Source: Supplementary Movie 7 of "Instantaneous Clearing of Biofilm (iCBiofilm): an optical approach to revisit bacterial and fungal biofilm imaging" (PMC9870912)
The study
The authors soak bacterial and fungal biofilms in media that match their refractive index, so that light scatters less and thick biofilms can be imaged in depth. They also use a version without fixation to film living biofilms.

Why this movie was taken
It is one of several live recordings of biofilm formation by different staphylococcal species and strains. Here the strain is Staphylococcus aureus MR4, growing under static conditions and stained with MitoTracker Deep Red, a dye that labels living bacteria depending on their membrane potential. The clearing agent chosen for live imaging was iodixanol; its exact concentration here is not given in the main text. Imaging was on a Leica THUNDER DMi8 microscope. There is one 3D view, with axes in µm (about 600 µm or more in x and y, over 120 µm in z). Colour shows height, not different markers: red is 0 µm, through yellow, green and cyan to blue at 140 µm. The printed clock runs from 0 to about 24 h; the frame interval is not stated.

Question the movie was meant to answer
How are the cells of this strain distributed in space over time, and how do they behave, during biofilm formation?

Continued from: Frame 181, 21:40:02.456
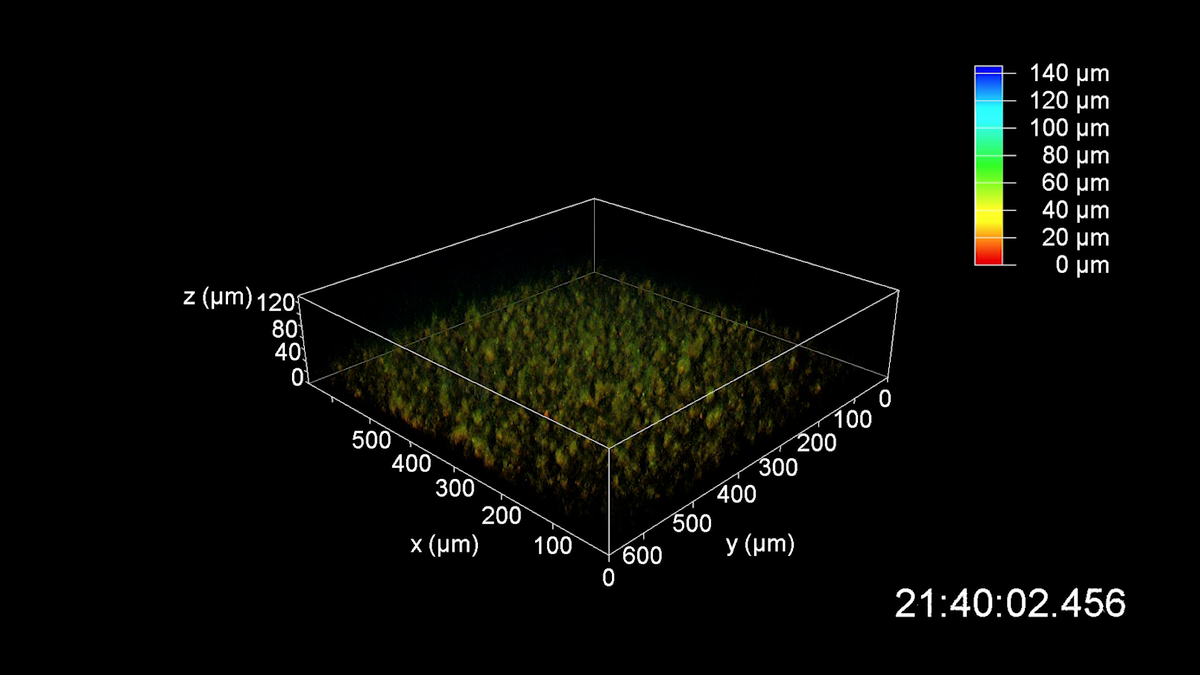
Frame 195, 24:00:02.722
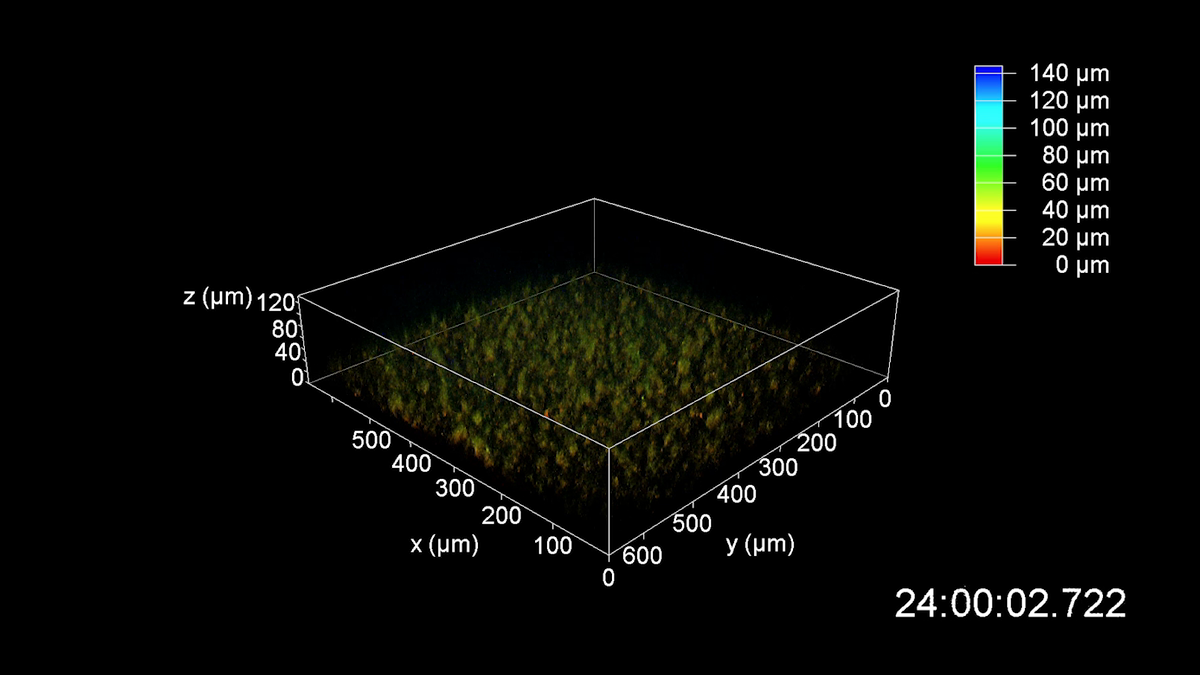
The MR4 sheet ends the recording as a held, nearly static layer whose membrane-potential signal is still declining slowly, to about a fifth of its 15 h level as displayed. From 21:40 to 24:00 many clumps in the centre and front keep their positions while dimming, and the dark gaps at the front edges and side corners widen slightly. I see no regrowth, new mounds or conspicuous aggregates leaving, so the population is probably near stationary phase, with no sign of large-scale dispersal.

The low-lying front focus persists to 24:00, and a second small one toward the front right also stands out as its neighbours fade. This second focus sits where the clump that came down in the first ten minutes had settled, so both are probably early clumps fixed to the substrate all along. Neither grew visibly while it could be seen, so they may be dormant cells, trapped dye or fluorescent debris rather than specially energised clusters. Their persistence argues against uniform bleaching but cannot settle why the sheet fades.

Over 24 h, then, MR4 went from scattered founders through mobile clusters and a mobile carpet to a flat, crowded sheet that locked in place, without lasting towers. Whether its dim cells are dead or merely de-energised remains unknown.

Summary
MR4 built a flat biofilm by multiplying as loosely held cells, covering the surface with a mobile carpet and only later locking it in place. At 0 h sparse, energised cells and clumps lay near the bottom, and little changed for about four hours. Foci then multiplied, most of them not staying where they appeared, and the labelled signal doubled about every 45 min between 8 and 9 h, most likely through division, with settling contributing. Between 9:40 and 11:10 rounded clusters formed, moved and vanished. Small foci filled the gaps, giving a nearly continuous carpet by 12:10, yet at 11–12:30 almost none of its pattern survived ten minutes. The sheet thickened, most clearly from 12:30 to 15:10, and its upper cells reached about 50–55 µm, above lowest cells near 20 µm. Its pattern began to hold from 13–15 h and was largely fixed by 17 h. Signal weakened from about 16:00 to roughly a fifth of its peak at 24:00. Growth had probably slowed as oxygen and nutrients ran short, with crowding and unlabelled matrix holding cells.

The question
The movie answers this partly. It shows distribution at the scale of clusters clearly: scattered founders (0:00), separate clusters (10:20), a nearly continuous carpet (12:10) and a thicker, flat sheet without towers (17:10). Behaviour is also visible, as a change from near-complete turnover within ten minutes (11:00–12:30) to a fixed arrangement (17:50–24:00). It does not resolve single cocci or follow most clusters across ten-minute steps, so division, settling, aggregation and detachment cannot be separated. Late distribution is uncertain because the 24:00 view shows only cells that still carry dye, and axial blur limits thickness estimates. One field cannot show how typical this is of MR4.

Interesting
First, the carpet was crowded before it was bound. In the companion recording of SE21, with the same dye and interval, a similarly dense layer kept its pattern, so weak early holding is probably a trait of MR4. I am confident of the turnover, less of the cause. Imaging every 30 seconds, with matrix stains and DNase or protease treatment, would test it.

Second, signal faded within a held layer. Most founder clumps had kept their signal for eight hours, and SE21 lost only about a fifth of its peak signal by 24 h and MR23 about half, so bleaching alone is an unlikely cause, though exposures may have differed. The two front foci seen to 24:00 are probably early clumps still fixed to the substrate; they never visibly grew and may be dormant cells, trapped dye or debris. A constitutive fluorescent protein, an unilluminated control field, oxygen sensors, a dead-cell stain and added fresh medium would separate bleaching, de-energisation and death.

Third, suspended bodies were most frequent from about 11:20 to 14:50, while the carpet was mobile, and rarer once it held, so exchange with the liquid may end as the cells lock together. I am moderately sure of the timing, but a rising, dimming sheet could hide later ones. Differently labelled planktonic and attached cells would show whether they arrive or are shed.

